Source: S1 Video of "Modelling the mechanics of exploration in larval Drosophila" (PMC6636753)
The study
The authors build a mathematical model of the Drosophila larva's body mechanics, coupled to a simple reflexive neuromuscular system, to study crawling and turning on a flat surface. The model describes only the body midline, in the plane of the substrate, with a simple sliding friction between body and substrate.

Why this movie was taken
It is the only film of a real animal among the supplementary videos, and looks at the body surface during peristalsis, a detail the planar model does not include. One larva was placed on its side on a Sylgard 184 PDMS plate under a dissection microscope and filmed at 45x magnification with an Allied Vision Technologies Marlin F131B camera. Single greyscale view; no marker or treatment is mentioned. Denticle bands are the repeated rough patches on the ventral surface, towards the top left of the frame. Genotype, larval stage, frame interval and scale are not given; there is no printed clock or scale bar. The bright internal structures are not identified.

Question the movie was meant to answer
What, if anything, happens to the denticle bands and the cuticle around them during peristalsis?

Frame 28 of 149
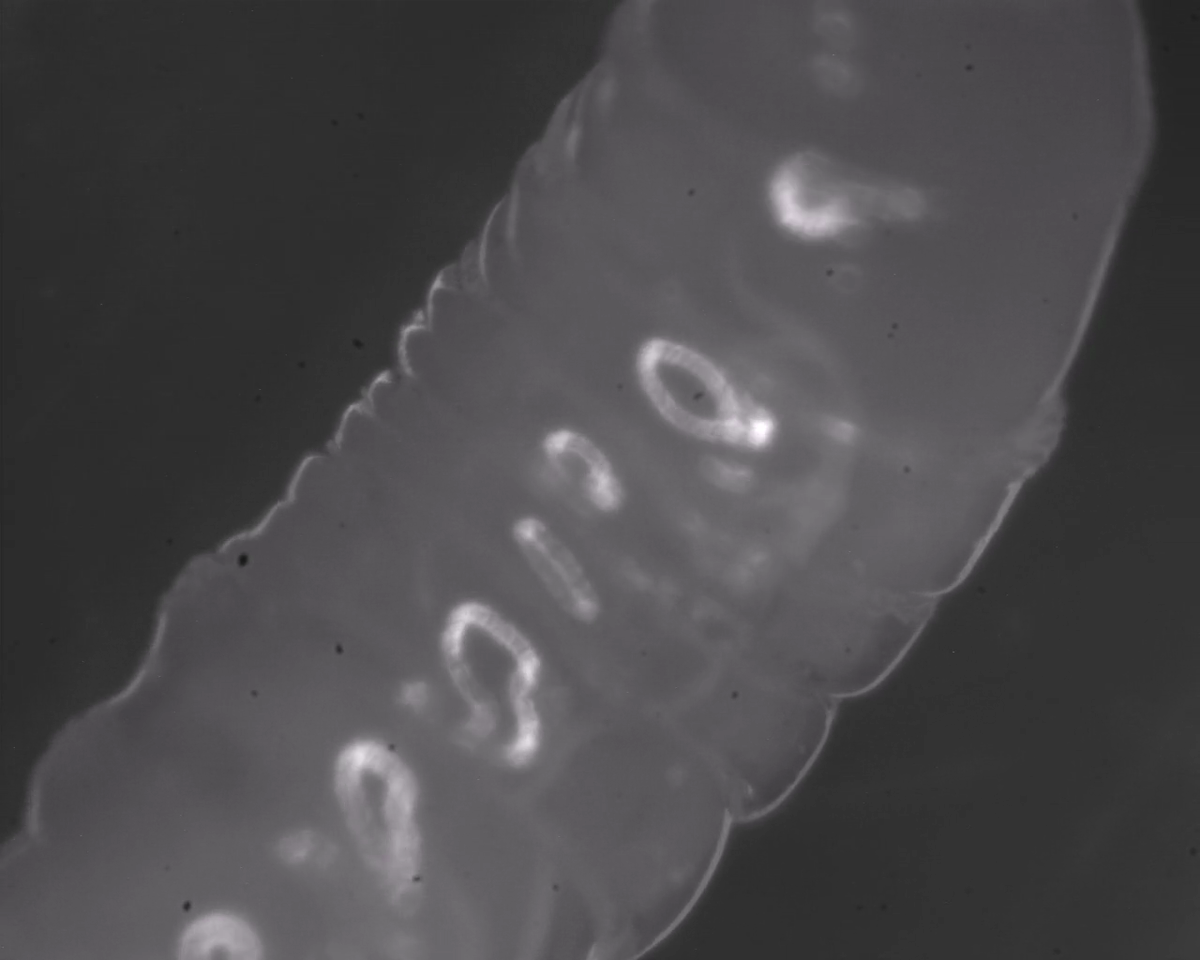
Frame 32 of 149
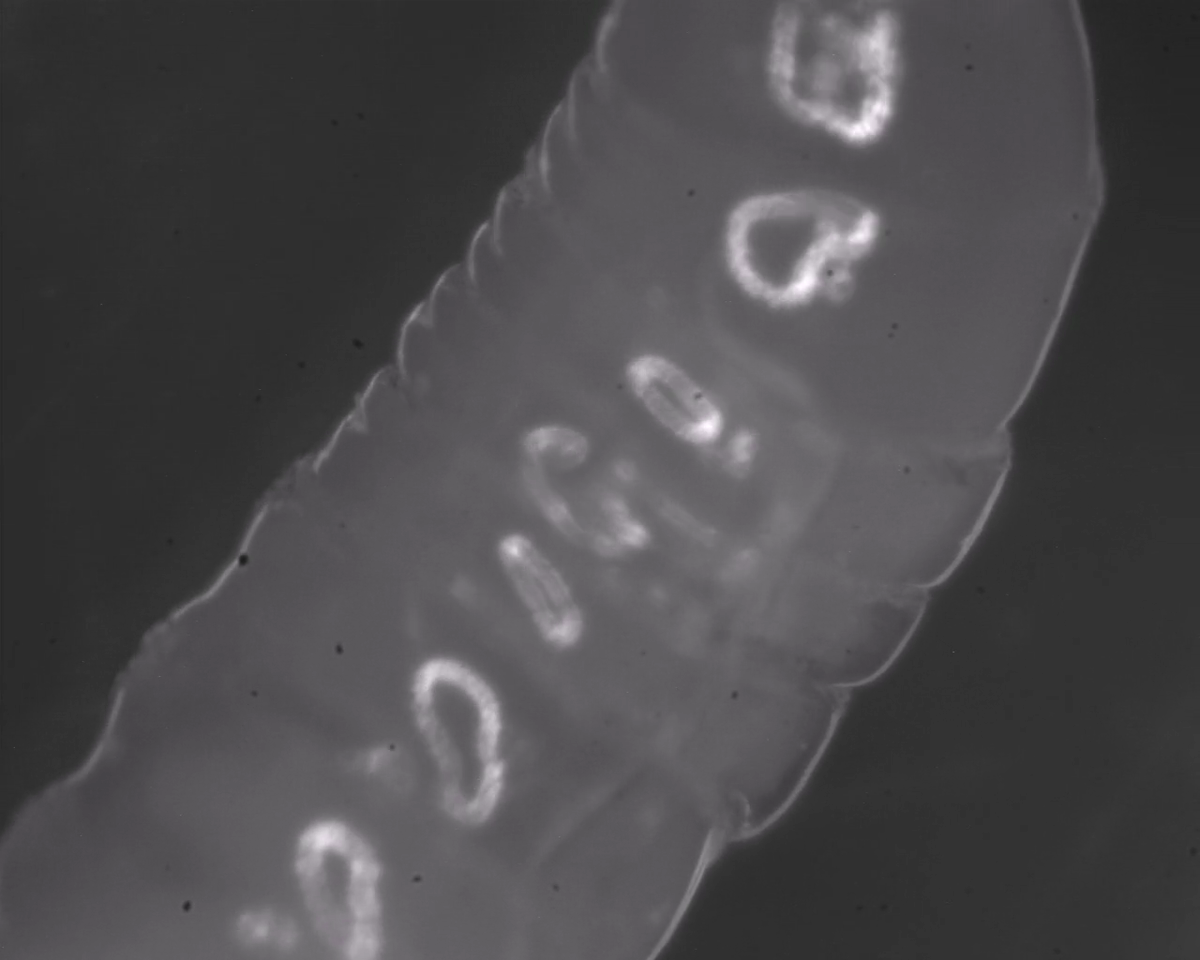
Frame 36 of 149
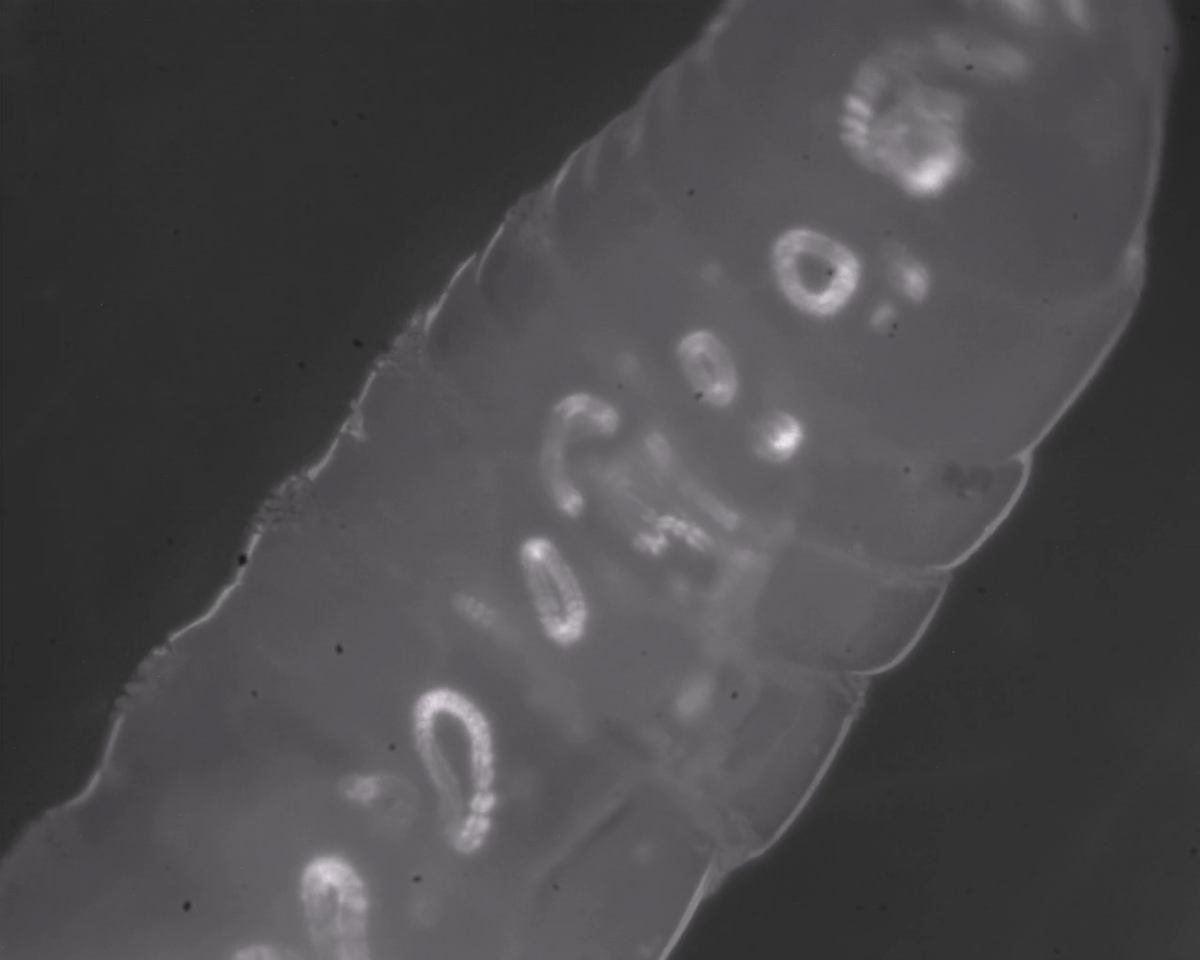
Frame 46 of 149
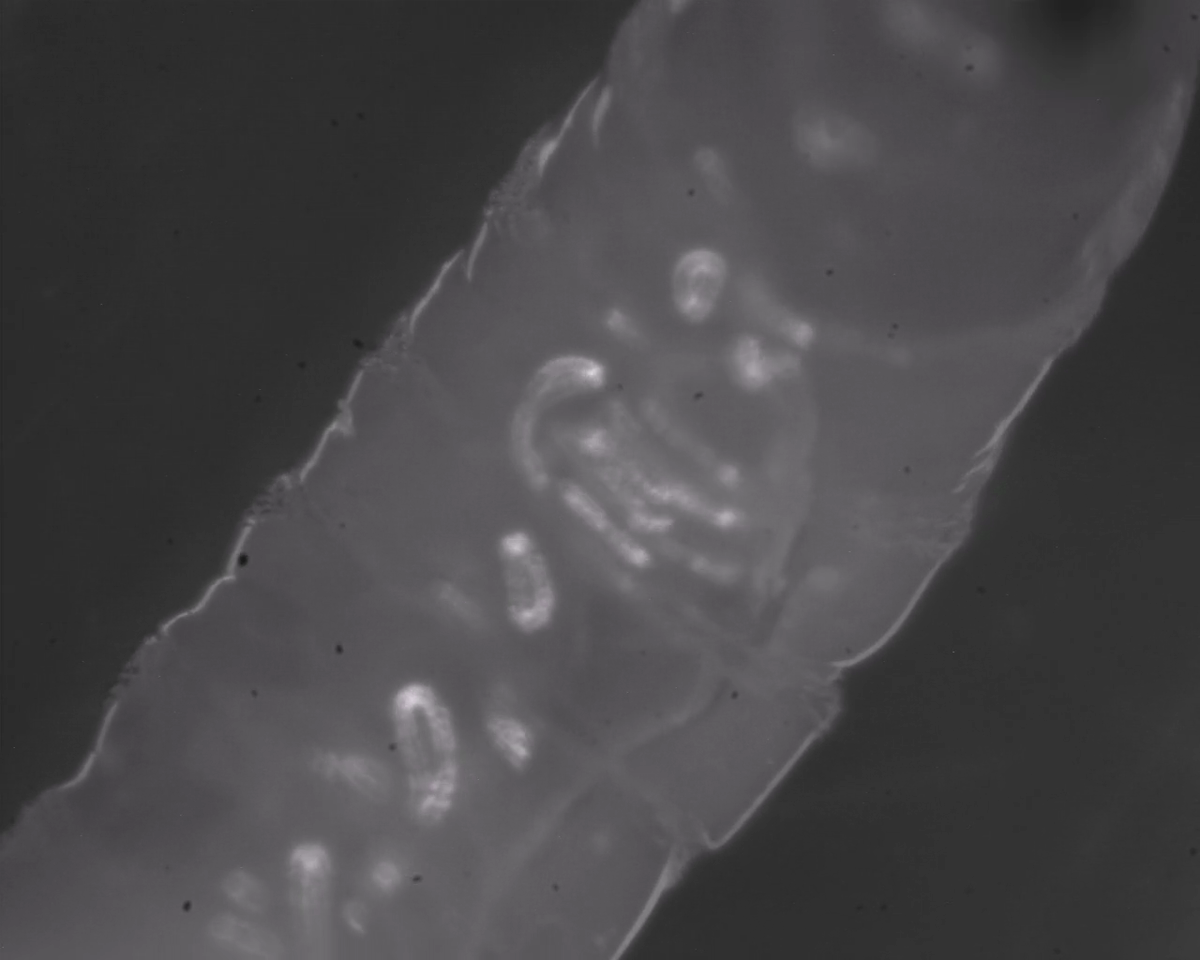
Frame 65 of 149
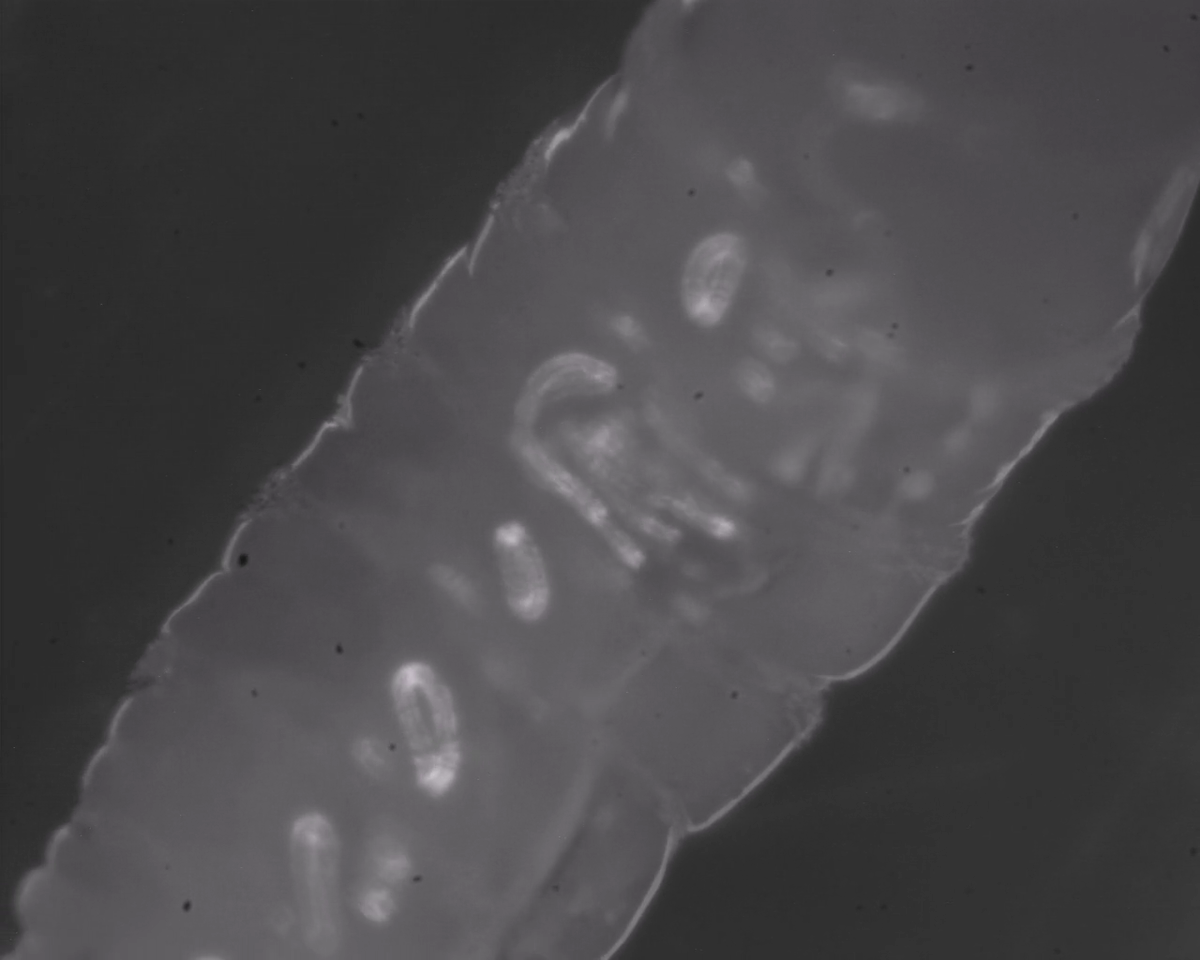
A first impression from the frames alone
Denticle bands are tucked into folds in order and returned, in all three waves. Seen: smooth cuticle beside each band rounds into scallops that meet over it. The rear band becomes a cleft before the next one (about 20 then 28; 76 then 79; 128 then 132), and both reopen from rear to front (about 32-34, 82-84, 136-140). Known: similar inversion of bands into pockets is described in larvae crawling in agarose-lined pipettes. Inference: peristalsis withdraws and redeploys the denticles, so contact with the ground could be gated by wave phase, which a constant-friction planar model omits. Grip itself is not measured here.

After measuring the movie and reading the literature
Crawling maggot folds each denticle band in turn
As each of three contraction waves passes along one fly larva lying on its side, the rough gripping bands of neighbouring segments narrow into skin folds one after another and reopen, which is what the authors themselves say this film shows.

Two tests that would settle the wider claim, three-dimensional imaging of the fold and measurement of ground contact, cannot be made on this film. What follows is about one larva and three waves.

A fly larva crawls by sending waves of segment shortening along its body. Its underside carries bands of tiny hooks, the denticles. The first reader saw two neighbouring bands tucked away and returned, in order, in all three waves.

The pixels bear this out in 3 of 3 waves. I straightened the underside outline and followed the bright smooth-cuticle lips beside each band. The lips rest about 53-79 pixels apart. The lower-left band narrows to 16-17 pixels, the next to 7-13. Their minima fall at frames 24-26 then 30, 78 then 80, and 131-132 then 135, and reopening keeps that order. The bands lose 72-88% of their width while smooth cuticle between them loses 21-35%, so the body is not merely being squeezed evenly. Internal landmarks keep nearly the same position across the body, which excludes a large roll but not a small one.

Several results narrow the claim. A third band, further back, leads in every wave but narrows only to 28-35 pixels, so complete-looking clefts form in two of three measured bands. Smooth cuticle also creases between bands. Denticle speckle is blurred just after reopening. Wave 3 timing is sensitive to threshold.

That the bands go inward is inferred. That folding gates grip is untested here. The underside of this side-lying animal faces open background, and the first band ends the film exactly where it began. Folding may therefore not need ventral ground contact, but stage position is unknown and no upright animal was filmed.

The observation is the stated content of the film: its title is 'Denticle bands fold into the larval cuticle during peristalsis', and the caption says the denticles fold or are squeezed in as the wave passes. The paper also links folding to friction, leaves it outside its model and calls for study; the appendix's friction has no wave phase. Figures 1, 4 and 9 show only the model. The nearest later paper, PMC11265794, imaged the same inversion in agarose-lined pipettes, mapped forces and reported full detachment during swing, largely the follow-up the first reader proposed.

What is added is a small set of numbers. The finding is real, ordinary and already reported in the source paper. Filming upright and side-lying larvae in three dimensions, with contact imaging, would decide the rest.

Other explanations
1. Body roll carries the bands out of profile (about 5%). Test run: the bright internal structures stay at 0.44-0.49 of body width through all three waves. That excludes a large roll; a small one is not excluded, and the test is weak because the bright structures change shape. Roll would also not bring the lips together along the axis by about 45 px in order.
2. Blur or focus change hides the denticles (about 3%). It does affect speckle just after reopening, but the gap is measured from sharp rims.
3. Uniform shortening. Against: 72-88% for the bands, 21-35% for smooth cuticle. Q's partial closure (about 55-67%) is intermediate.
4. Passive buckling versus active retraction: cannot be told apart. Smooth-cuticle notches suggest some general buckling.
5. Head and tail: the wave runs lower left to upper right (seen); that this is tail to head is inferred, as neither end is clearly visible.

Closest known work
Nearest outside the source: PMC11265794 (opened by passages; eLife 2024). Third-instar larvae imaged laterally in agarose-lined pipettes: the posterior denticle row moves to meet the anterior row, 'inverting the cuticle and sequestering the whole protopodia into a travelling pocket', then unfolds; full detachment in swing; forces mapped by optical interference; drag avoidance argued. Same: fold, sequence, functional reading. Differs: ventral side on the substrate and moving forward.
PMC6636753 (opened; source): the same film, the same observation and the friction idea, without numbers.
PMC9199175 (opened by passages): model with direction-dependent friction.
PMC9958210 (opened by passages): slipping larvae, no denticle folding in the passages returned.
PMC13006524 (opened; no match for denticle, pipette, fold).
Left as new: only numbers from one animal, and the remark that folding occurs with the underside off the plate.

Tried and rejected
Outline-depth kymograph and dark-speck energy were confounded by dust and blur and replaced by the lip gap. P tracker 'minima' of 3-7 px at frame 136 are tracking errors and not used. Opposite lip motions (P closes mainly by its rear lip moving up, A mainly by its front lip moving down) differ at A from the published 'posterior row moves to meet the anterior row', but lab-frame motion in an animal that makes no net advance cannot decide this, so no claim is made. Internal landmarks as a roll test excluded only a large roll.

